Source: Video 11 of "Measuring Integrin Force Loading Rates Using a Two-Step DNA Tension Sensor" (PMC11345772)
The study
The authors build a DNA probe carrying a cRGD integrin ligand that opens above 4.7 pN and shears irreversibly above 47 pN, each step with its own fluorescence signal. The time between the two steps in single molecules gives an average force loading rate under living NIH-3T3 mouse fibroblasts.

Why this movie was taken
It maps loading events by speed for one untreated cell (cell #1), seeded on the probe surface about 25 min before imaging. Single panel: the grey image is reflection interference contrast microscopy (RICM), which shows the cell-substrate contact; probe fluorescence is not displayed. Circles are overlaid by automated analysis at detected shearing events: purple for fast loading, black for slow. Printed labels give frame number and a count, apparently of events so far. Axes appear to be in pixels; no scale bar or clock is shown. Imaging was at 0.1 Hz over about 100 min; how the printed frame number maps to time is uncertain.

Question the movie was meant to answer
Is there any pattern in where and when fast and slow loading events occur?

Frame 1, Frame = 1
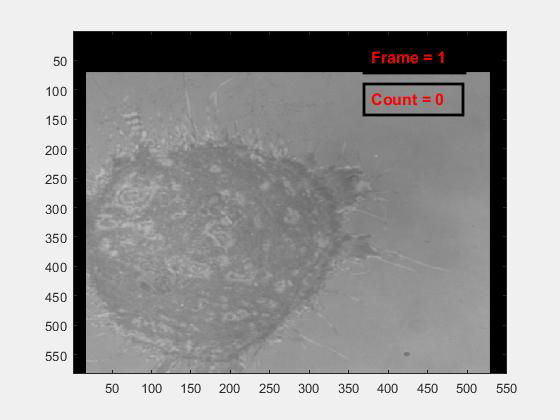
This fibroblast holds its substrate through integrins, which bind the cRGD ligand outside and couple through adaptors such as talin to actin inside. In fibroblasts generally, actin flowing rearward from the edge and myosin II contraction pull on these bonds, and how fast force builds helps decide whether a bond slips, breaks or recruits reinforcement. Each probe acts as a two-mark stopwatch: its hairpin opens above 4.7 pN, its duplex shears above 47 pN, and the delay between them gives an average loading rate. Shearing releases the ligand, so a sheared probe cannot report again.

The cell has already spread into a broad, roughly round footprint, with RICM darkening where its membrane lies close to the surface. Paler patches and rings inside that footprint are probably places where the ventral membrane stands farther off, so contact is extensive but uneven. Fine spikes fringe the rim, and two short, broad protrusions on one flank carry long thin processes, either filopodia or retraction fibres; a single frame cannot say which. The cell has no clear overall front and rear. The count of zero means no shearing event has been scored yet in this recording, not that the integrins are unloaded, since the cell had about 25 min to pull beforehand.

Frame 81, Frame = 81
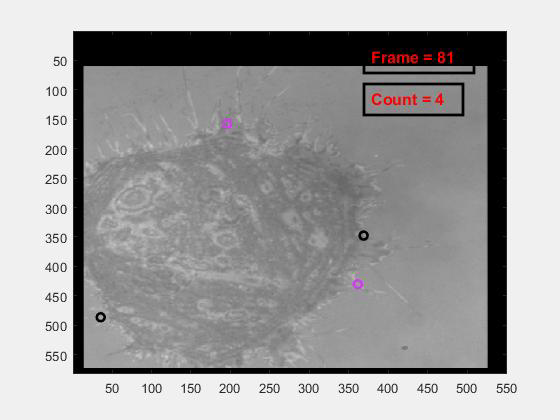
The fibroblast is still remodelling its footprint, and all four integrin ruptures scored so far lie at its rim. Two loaded fast, one among spikes just ahead of a small peak pushed out from the upper margin and one among thin processes on the lower right flank. The slow pair lies at the lower left margin and on the right flank, at the edge beside a protrusion and about a quarter of a cell width from the second fast event. Companion single-molecule traces of this cell, read at 10 s per printed frame, give about 1.2 and 0.7 min from opening to shearing for the fast pair and 4.2 min for each slow bond. Both speeds therefore occur along one flank, but four events cannot establish a pattern.

On the right flank, the membrane has filled much of the gap between the two protrusions. That advance, and the way the long processes swing and change length, makes them more likely filopodia than passive retraction fibres. The upper left margin has smoothed into a taut line and the ventral surface shows more long streaks, probably reflecting contractile actin bundles.

Rim adhesions probably pull hardest, through actin flow and myosin. Alternatively, probes farther in may already have been sheared before imaging, leaving intact ones mainly where the edge meets fresh surface.

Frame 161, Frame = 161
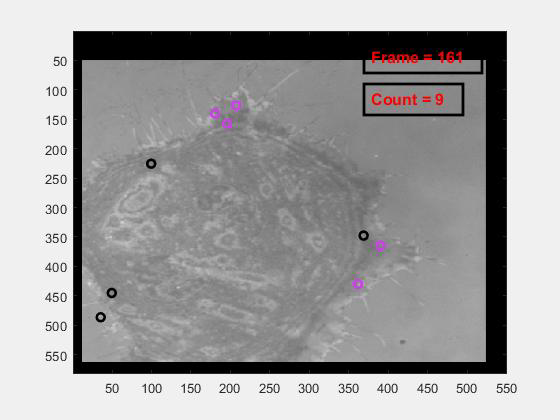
The fibroblast is concentrating its outgrowth into two protrusions, and its fast-loading ruptures now cluster there, sometimes ahead of the membrane that later covers the site. The upper peak has pushed outward into a close-contact lobe that carries three fast events, two of them new; one of the new ones came among thin processes around frame 95, before the lobe reached it. On the right flank a new fast event came near frame 85 at the tip of a short stub, and the tapered protrusion then extended well past it. The two new slow events lie along margins that are not advancing: one on the taut upper left edge, the other at the lower left, where the membrane appears to have pulled back slightly.

Filopodia or young protrusions gripping fresh surface may therefore load bonds abruptly, through rearward actin flow or myosin near their bases, whereas contractile bundles along settled edges build force gradually. In other cells, filopodia last longer when myosin IIA filaments sit at their bases (PMC6689027), so such processes can plausibly carry load. Five fast and four slow events make this only suggestive, and they interleave in time, so no temporal pattern shows.

Slow ruptures at non-advancing margins show that intact probes remain there, so fresh surface cannot explain every rim event. The interior, still patchy in contact, has none scored.

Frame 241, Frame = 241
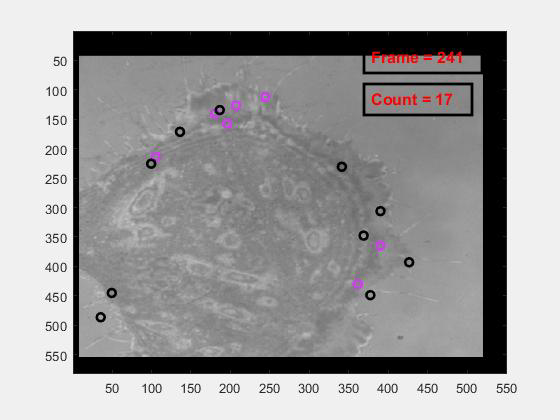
The fibroblast is broadening its protrusions into a wider, flatter margin, and the link between outgrowth and fast loading has weakened. The upper lobe has spread sideways, thin membrane has advanced beyond the taut upper left edge, and the lower right flank has pushed out a scalloped lobe. The tapered right protrusion first lengthened, then, late in the interval, its tip drew back while membrane filled in along its sides, leaving a blunter wedge.

Of eight new ruptures, six loaded slowly, including one at that tip near its furthest reach and one among the upper lobe's fast events. In the companion traces the tip bond took about 3.6 min to load, over a period when the protrusion was still lengthening, so outgrowth does not require fast loading. A new fast event sits beside the older slow one on the upper left edge, so my earlier split between protruding and settled margins does not hold up. Loading rate probably depends more on each bond's local clutch engagement and adhesion maturity.

The last four events are all slow, but that run could be chance. Every event remains near the rim, mostly along or outside curved bands that are probably actin arcs.

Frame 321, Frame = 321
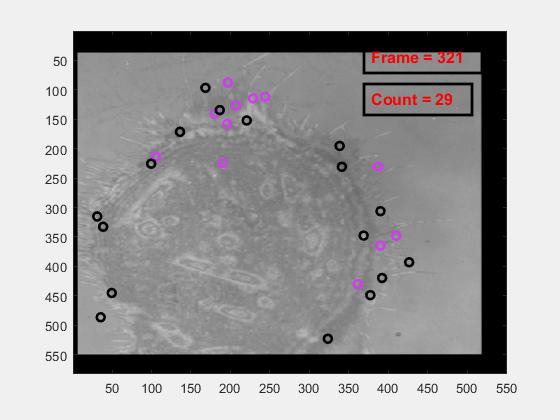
The fibroblast has switched from spreading to pulling its margin inward, probably because myosin II contraction now outpaces actin-driven protrusion. The left side, which had run out of view, has drawn in and left a dense comb of thin processes, most likely retraction fibres still anchored by adhesions. The right flank and scalloped lower right lobe have withdrawn too, stranding older event marks outside the body. The upper lobe kept advancing at first, then collapsed.

Of twelve new ruptures, five loaded fast and seven slowly. Five came between frames 281 and 289, little more than a minute, and they were spread over the left edge, the right flank, the upper lobe, the upper right shoulder and the interior. A cell-wide rise in contraction just as the margin turned inward would explain such a scattered burst, although chance could too. Two slow ones lie at the retreating left edge, as expected if tension builds gradually on established adhesions. In the upper lobe, a fast rupture came near its fullest reach and a slow one as it shrank, but such pairs are few. Fast events broke the earlier slow run, so a trend in time is still not evident.

One fast event lies inside the arcs, the first scored there: intact probes and strong pulling can occur beneath the interior, though rarely.

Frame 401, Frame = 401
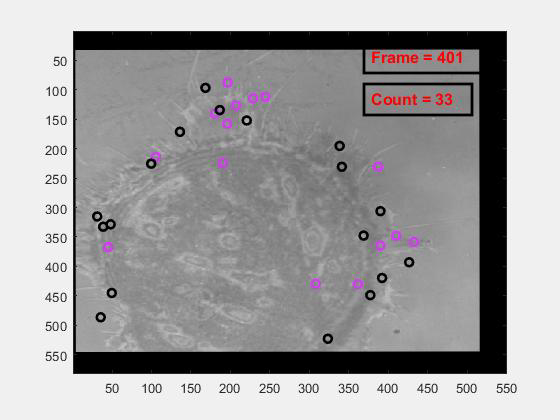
The fibroblast is still drawing in its margin, most clearly at the top, where the bright edge band and the arcs beneath it have moved inward. This leaves the old lobe's event marks among thin processes outside the body, consistent with myosin II contraction continuing to outpace protrusion there. Retraction is not uniform, because a small dark, fringed lobe on the upper right shoulder may be renewed protrusion.

Four new ruptures came within about 13 frames and then stopped: first two fast, then one fast and one slow almost together. One fast and the slow one lie near each other on the retracted left edge, and another fast one lies beyond the right flank, beside a thin process. Companion traces sharpen the left-edge pair. The slow bond took about 8 min, the longest of any traced, so it opened while that edge was being pulled in and held on afterwards, as expected of an established adhesion under gradually rising tension. The fast bond took about 1.5 min, only just inside its class. A retreating edge can therefore contain quite different loading histories, but it still leans toward gradual loading.

The remaining fast event is the second inside the rim. Totals of 15 fast and 18 slow still show no clear spatial or temporal split. The later pause could be chance or fewer intact probes.

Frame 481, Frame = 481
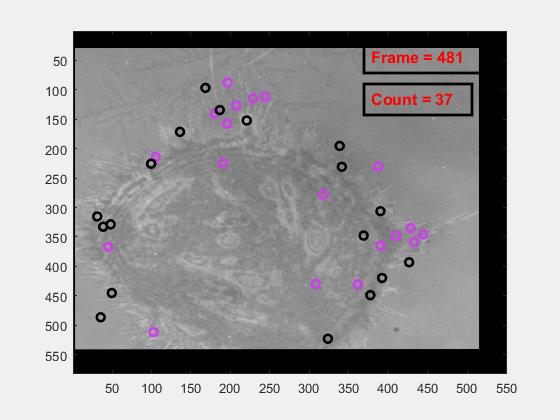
The fibroblast is pulling in on one flank while pushing out on another, and its body stays broadly round. The lower left margin withdrew between about frames 417 and 429, roughly 2 min, to a slanting edge, leaving a comb of probable retraction fibres, most likely because adhesions there yielded to myosin II tension. The right flank then regrew a tapered protrusion with long processes, so contraction no longer dominates everywhere.

All four new ruptures loaded fast. Companion traces give about 0.3 to 0.5 min from opening to shearing, at or below the shortest times seen earlier. One appeared among the lower left fibres at frame 429, as the withdrawing edge finished passing that site, which fits abrupt load transfer as neighbouring bonds fail. Two lie near the right tip: one came at frame 427 on the short stub before it grew, the other near frame 463 once it had extended. Rapid actin flow against young bonds is a plausible cause there. The other is the third event scored well inside the rim, all fast.

Fast events now number 19 against 18 slow. Three quite different settings, a withdrawing edge, a growing tip and the interior, all loaded quickly, and seven of the last eight events were fast. A change in the cell's state over time now seems at least as likely as a rule tied to protrusion, though chance is not excluded.

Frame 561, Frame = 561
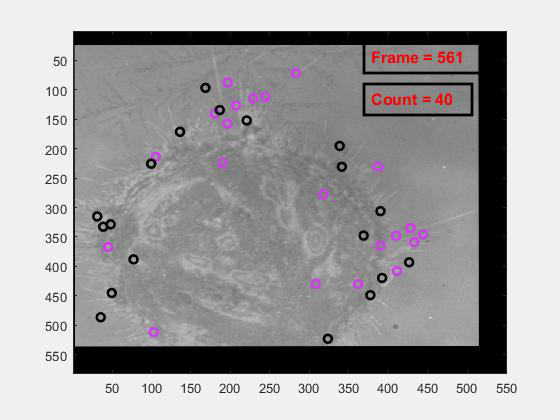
The fibroblast is giving up its newest protrusion. The right flank has drawn back to a blunt margin, leaving its fast-event marks and a long thin process outside the body. The left tip has also pulled in slightly, while the lower left margin looks fuller, suggesting that actin-driven outgrowth resumed there after its rapid withdrawal.

Three ruptures came within about 10 printed frames, under 2 min, then none followed. A fast one lies on the lower side of the right protrusion, a slow one just inside the left edge. They sit on opposite flanks, so one local adhesion failure cannot explain both; a brief cell-wide rise in myosin II tension could, but so could chance. The other fast event lies far above the body. No process is visible there at the moment it was scored, but by frame 541 a long thin one runs through the site and similar processes reached that way earlier, so a filopodium too thin or too high to resolve is plausible. A false detection remains possible.

Totals of 21 fast and 19 slow say little, because the class boundary falls near this cell's median loading time. The companion traces say more: these three bonds took about 0.3, 0.8 and 2.0 min, so quick loading has largely persisted, and even the slow one is among the quickest of its class.

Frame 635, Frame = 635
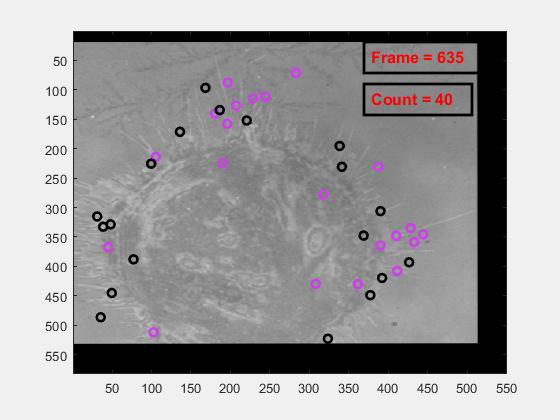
The fibroblast keeps remodelling its edge, but none of that activity produces a scored rupture: the count stays at 40. The upper left margin is the most active, where pale, fringed membrane fans outward and the bright band behind it breaks into several streaks. Renewed actin protrusion that ruffles or only loosely touches the surface is a likely cause. Along the left flank thin processes stand out more, though whether they grew or were left by slight retraction is unclear. The right flank stays blunt, its long process still in place.

New ruptures peaked at 12 between frames 241 and 321, then fell to 4, 4, 3 and now 0. A companion map of this cell, apparently of probes that opened and closed again without shearing, also peaked then but has not stopped: roughly 50 marks appear on or near the cell in this interval, down from about 170 at the peak, although some are background because marks also appear far from the cell. The integrins are therefore probably still pulling past 4.7 pN, less often and without reaching the shearing step. Weaker pulling, bonds failing early, fewer intact probes and bleaching could all contribute.

The final tally, 21 fast and 19 slow, shows strong rim bias for both classes and no convincing separation in place; all three interior events were fast, too few to generalise. Time separates them better, with nine of the last eleven events fast.

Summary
The fibroblast grips its surface through integrins bound to cRGD. Actin flow and myosin II probably pull those bonds, and each probe that unfolds and then shears reports one bond's average loading rate. Companion traces of the same cell fit 10 s per printed frame, so the movie lasts about 106 min. Their opening-to-shearing times put fast events at about 1.5 min or less and slow ones at about 2 min or more, a boundary near this cell's median.

At frame 1 the cell was broad, round and already in extensive contact. By frame 161 it had pushed out an upper lobe and a tapered right protrusion, and by 241 these had broadened. By 321 the margin was drawing in, leaving probable retraction fibres, as if contraction now outpaced protrusion. The upper edge continued inward through 401. Between about 417 and 429 the lower left margin withdrew, and the right protrusion then regrew, but by 561 it had retracted too. Through all this the body stayed broadly round. At 635 only the upper left fringe looked active.

Forty ruptures were scored, 29 of them by frame 321 and none after about 509. Smaller openings apparently continued on the cell, so it probably kept pulling, but less often or less hard. Fewer intact probes or bleaching may add to the silence.

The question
In place, no pattern separates the classes. Both occur mostly near the margin at the time (frames 161, 321, 635), with only three events scored well inside, all fast. Fast events look gathered in the upper lobe and at the right tip, and the left flank is mainly slow (three fast, seven slow). Yet an event's nearest neighbour shares its class no more often than chance (19 of 40), and slow bonds also sheared in the lobe and at the tip.

In time there is a late shift. Fast events were 12 of 29 through frame 321 but 9 of 11 afterwards. The traced loading times show it more clearly: a median of about 2.2 min through frame 321, with no trend inside that period, against about 0.5 min for the last seven events after frame 401. If force rises steadily, that is roughly 0.3 against 1.4 pN/s. However, I chose the split afterwards, the late events are few, and one partly cropped cell cannot show whether this is general.

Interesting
1. The right flank protrudes, withdraws and protrudes again in nearly the same place (161, 321, 481). Processes left behind might preserve adhesions that guide regrowth; in other cells, paxillin is recruited onto integrin left in a retraction fibre when the cell spreads back over it (PMC10920918). I am confident of the recurrence but not of the cause. Labelling paxillin and cutting the processes with a laser would test it.

2. Ruptures peaked between frames 241 and 321, as the margin turned from advance to retreat, and five fell within frames 281 to 289 in five different regions. The companion map of openings peaks in the same interval. Contraction may load adhesions that recently formed on fresh probes. The timing is clear, but cause is weakly supported because probe supply also changes. Imaging intact probes alongside myosin light chain, with acute blebbistatin, could separate these explanations.

3. A pale ringed patch in the right interior stays in almost the same place from frame 161 to 635 while the margin remodels. It may be a stable dome of ventral membrane raised off the surface, perhaps bordered by actin. I am fairly confident it persists but unsure what it is. Multiwavelength RICM with membrane, actin and nuclear labels would identify it.

